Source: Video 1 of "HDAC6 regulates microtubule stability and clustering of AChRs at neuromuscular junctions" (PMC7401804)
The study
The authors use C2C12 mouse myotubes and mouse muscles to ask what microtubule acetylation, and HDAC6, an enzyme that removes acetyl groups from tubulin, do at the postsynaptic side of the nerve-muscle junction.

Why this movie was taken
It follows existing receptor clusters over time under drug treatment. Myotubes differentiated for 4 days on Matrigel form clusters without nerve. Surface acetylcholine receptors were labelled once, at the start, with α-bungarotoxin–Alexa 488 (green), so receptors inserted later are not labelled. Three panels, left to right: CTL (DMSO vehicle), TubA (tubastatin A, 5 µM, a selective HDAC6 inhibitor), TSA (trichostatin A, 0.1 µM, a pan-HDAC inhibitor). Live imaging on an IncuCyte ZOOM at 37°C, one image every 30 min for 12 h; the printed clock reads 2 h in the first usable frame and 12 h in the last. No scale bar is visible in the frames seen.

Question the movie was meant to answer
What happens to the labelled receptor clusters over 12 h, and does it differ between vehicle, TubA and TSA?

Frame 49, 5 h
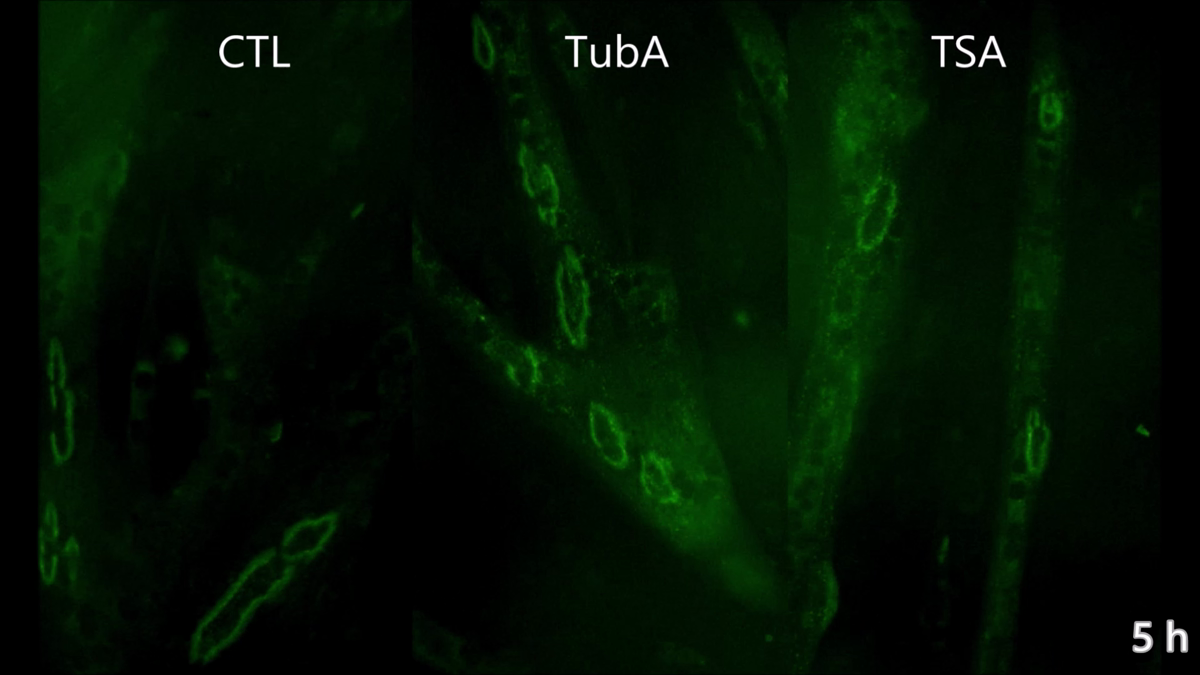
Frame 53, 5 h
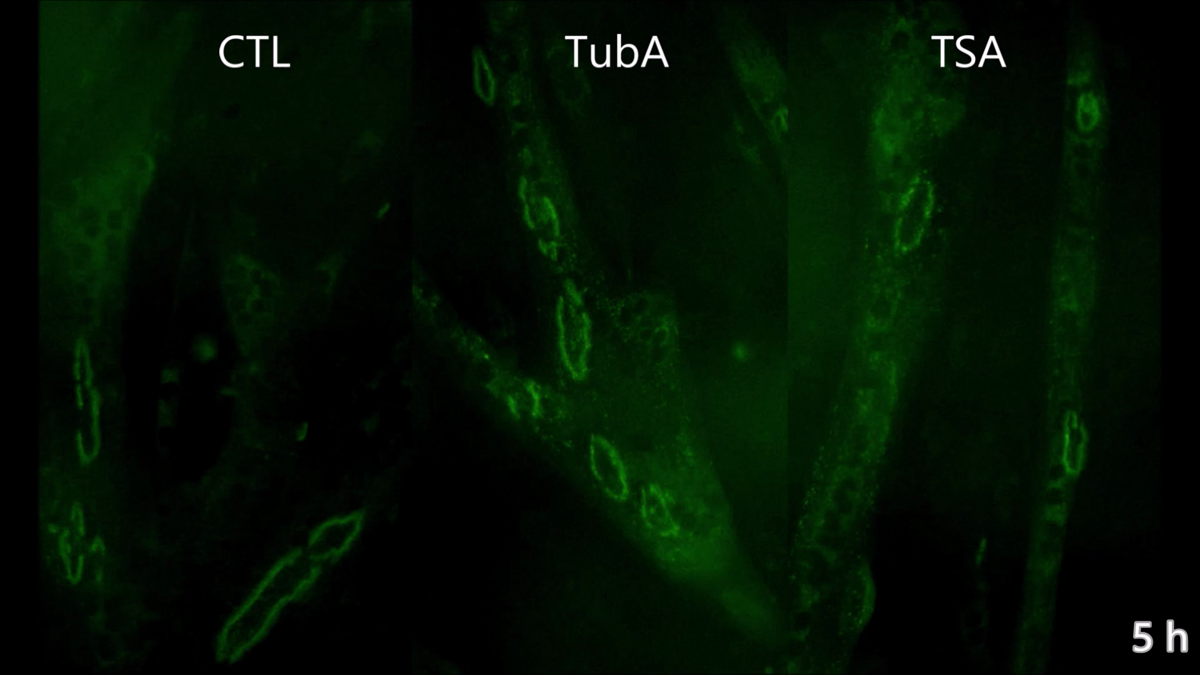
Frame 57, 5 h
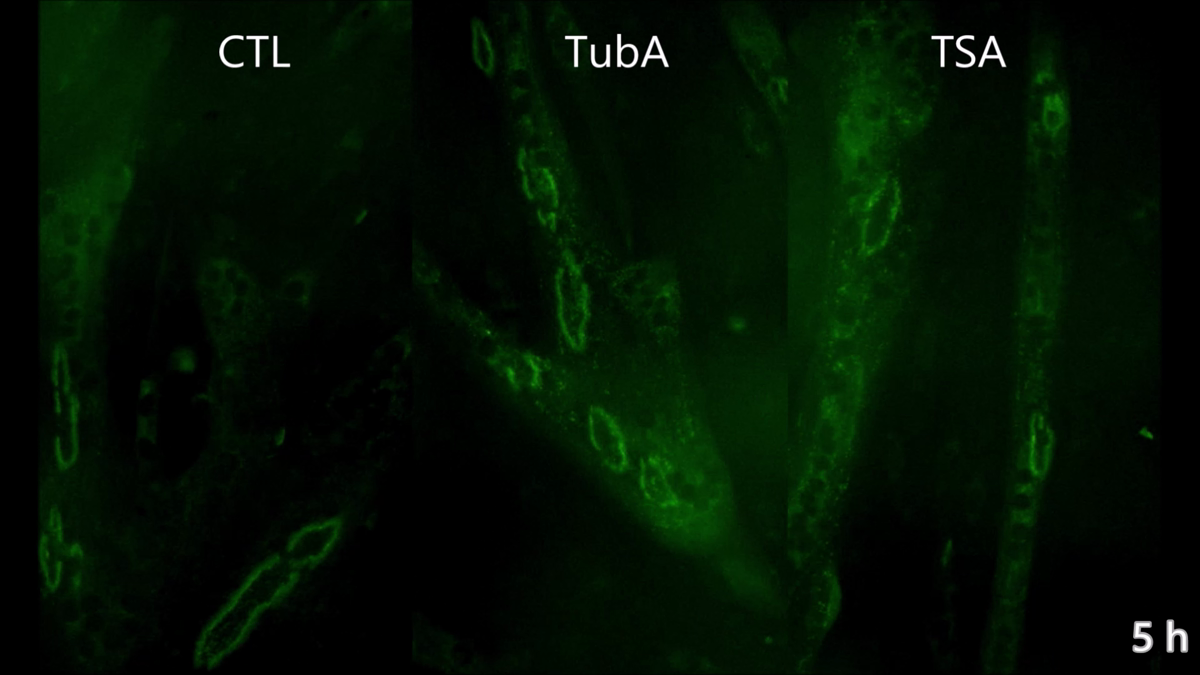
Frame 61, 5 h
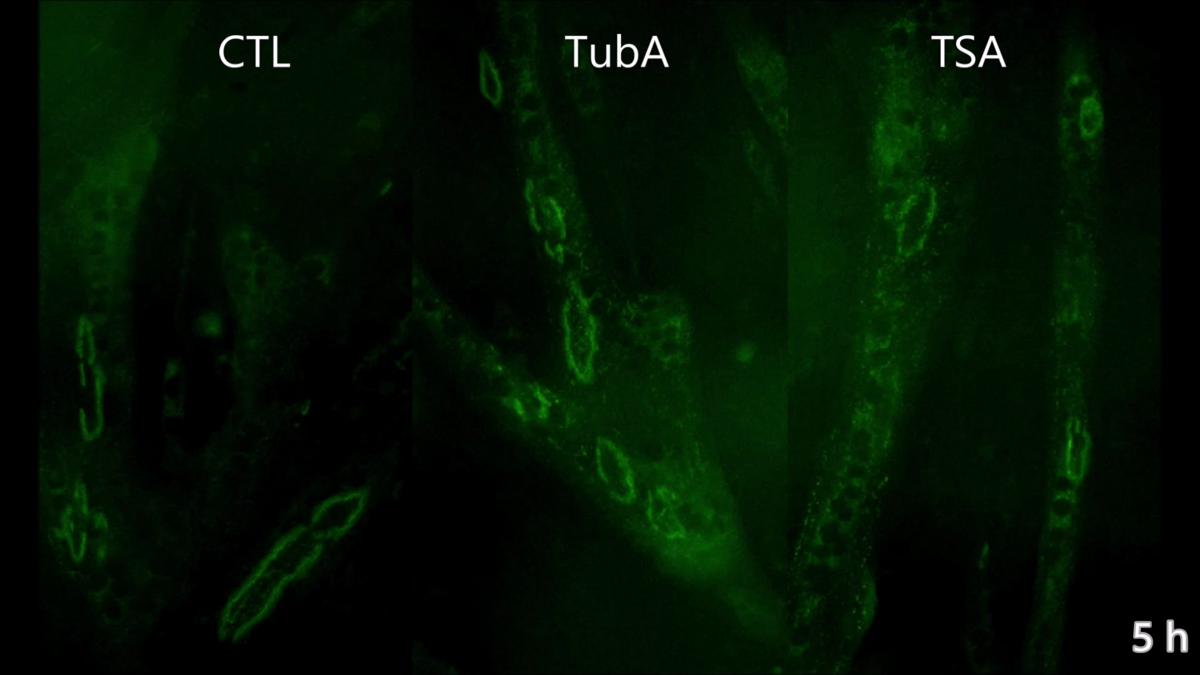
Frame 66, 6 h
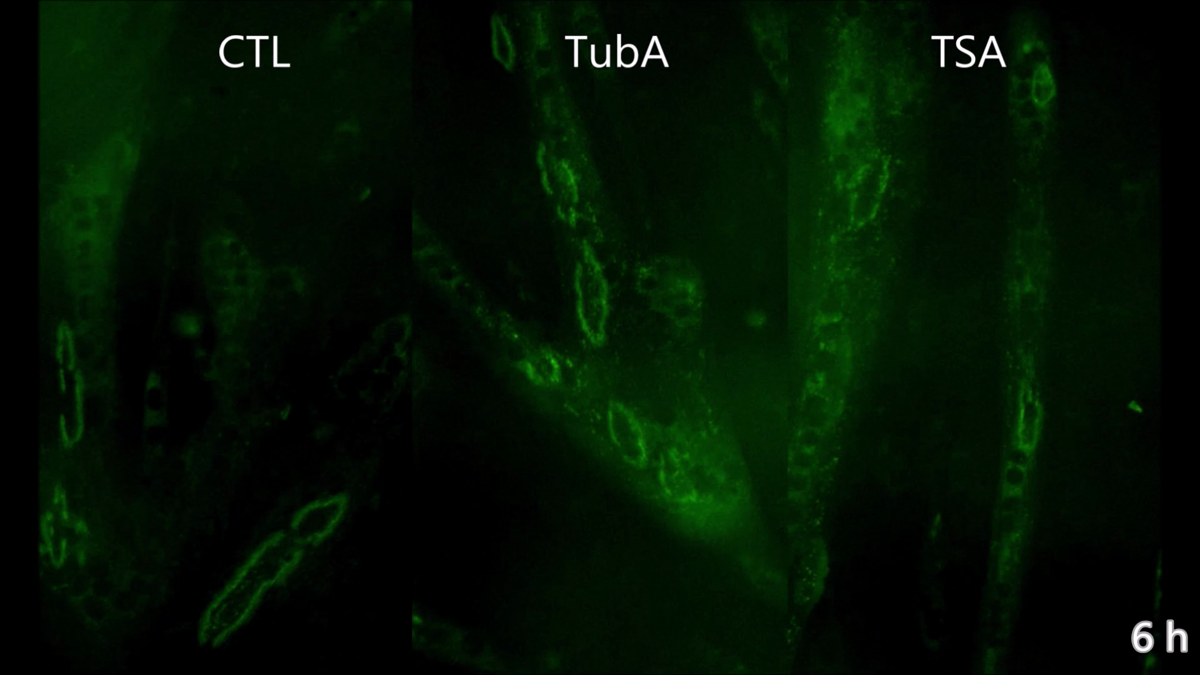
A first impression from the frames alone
Two myotube surfaces appear to bridge and join where the long oval is lost. Seen: fine puncta lie between the oval's upper end and the blunt end from about 4-5 h. By about 6-7 h (frames 74-85) a brighter strand spans the gap. By 9-10 h (frames 121-126) a beaded edge runs continuously across, and from 10 h the formerly dark gap holds dotted strands and granules. The oval loses its rim as this contact broadens. The notes treat the strands only as rim remnants or endosomes. Inference: two myotubes or branches may be making contact, spreading over each other or fusing, so the oval's loss could be a response to local membrane remodelling rather than a direct effect of HDAC6 inhibition on receptor traps. One cell sliding over the other, or a focus change that reveals an existing sheet, would look similar.

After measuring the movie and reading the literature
Muscle cell gap closes; cluster loss is wider
In one drug-treated field the space between two muscle-cell arms, probably already covered by a thin sheet, thins and then closes, but receptor clusters away from it break up as early or earlier, so joining is a poor explanation for their loss.

What cannot be tested comes first. The movie has one colour and no membrane, phase or content marker, so it cannot show whether the two arms are one cell or two, whether they fuse, or what breaks a receptor ring. Everything below concerns one gap in one tubastatin A field.

The late events are seen. Puncta gather between the long ring and the nucleus-filled lobe from about frame 40, a strand brightens at frames 49-83, and a beaded edge crosses from frame 121, followed by strands across the space.

The empty starting gap is not seen. Early on the gap is four to seven times brighter than the cell-free wedge across the ring, and nuclear shadows come close to the ring. A further test narrows this: the gap is only about 5-12 levels brighter than the far side of the broad arm, so glow supplies part of the signal. A thin sheet at the start is likely, not proven. The gap then dims to the level of nearby haze at frames 96-104, when it may truly open, and refills from about frame 134 as the lobe swings onto the ring's arm.

Does joining destroy the ring? All five rings in the panel are lost. Over three reference images and four thresholds, the bridged ring is last or second last to fail in 12 of 12 combinations. While the strand forms, it loses little shape. Two facts go the other way: strand and puncta appear before it fails, and its sharpest drop, frames 113-121, is the largest of the five and coincides with the beaded edge. A local contribution is therefore possible, but bridging is not needed to explain the loss.

The other panels help only a little. In control, a void narrows while two of three clusters keep their shape, but the drug differs and the void measure is rough. In TSA, four of four clusters fall below the cutoff at some time with no bridge visible, though one recovers. Video 2 showed nothing similar by eye.

The paper's Figure 4E appears to show this field without comment, and its conclusion rests on 162-286 clusters per condition. The nearest fusion study opened proves fusion by colour mixing (PMC8693863). What is left as new is a description of one shape change. Verdict: observation partly confirmed, cause not supported, interest low.

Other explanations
1. Two myotubes meet and fuse, and this destroys the oval. FOR: strand before failure; largest drop as the edge crosses; gap possibly open at 96-104. AGAINST: three of the four other ovals fall below 0.5 before it (frames 91, 104, 113 against 117). About 8%.
CTL comparison, weaker than it first looked: dark fraction of the void 88% to 42%; 2 of 3 clusters stay above 0.5 (0.72, 0.58), the third falls below at frame 134. Vehicle, not TubA; fixed threshold; row widths erratic with much dark area left.
TSA: 4 of 4 clusters fall below 0.5 at some time (frames 70-113) with no bridge visible, but T4 ends at 0.59 and T2 passes back through 0.59 before 0.39.
2. Two apposed cells from the start, one sliding over the other: same pixels, not excluded; about 20% for the geometry.
3. Focus change or haze alone: contributes to the early signal, but the lobe edge moves smoothly over many images.
4. Rim remnants or vesicles: plausible for many puncta, which also rise in the broad arm, 0 to 5 per 1000 px²; cannot explain the moving lobe.
5. Crowding by nuclei breaks the ovals: seen beside several, not tested.

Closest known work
Nearest opened: PMC7401804 (source). Same field and same cluster loss; it leaves the lobe and gap undescribed, and that description of one event is all that remains new.
PMC8693863 (opened, passages): time-lapse myoblast-to-myotube fusion proved by mixing of cytoplasmic DsRed and membrane GFP. Same: muscle cells joining in culture. Differs: mononucleated partner, fusion shown, no receptor clusters in the passages read.
PMC7066178 (opened, passages): receptor clusters and their remodelling in cultured C2C12 and primary myotubes. Differs: no neighbour contact as a cause of loss in the passages read.
PMC1924855 (listing only): cluster dispersal through Src-family kinases and phosphatases.
PMC13594122 (opened, but only front matter returned): no comparison possible.
No paper tying myotube contact to cluster loss appeared in the title and abstract searches.

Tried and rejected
Dropped from my first version: that loss simply precedes joining (strand and puncta come first, and the sharpest drop coincides with the beaded edge), and that the gap is far brighter than all surroundings (only modestly above the far side of the broad arm). Failed measures not used: lobe top at frames 151-156, upper-band edge at frames 70-83. For the third reference image, the 'drop 23-49' values are invalid because tracking began after frame 23. Template matching is noisy after a rim is gone (small oval rebounds to 0.63).

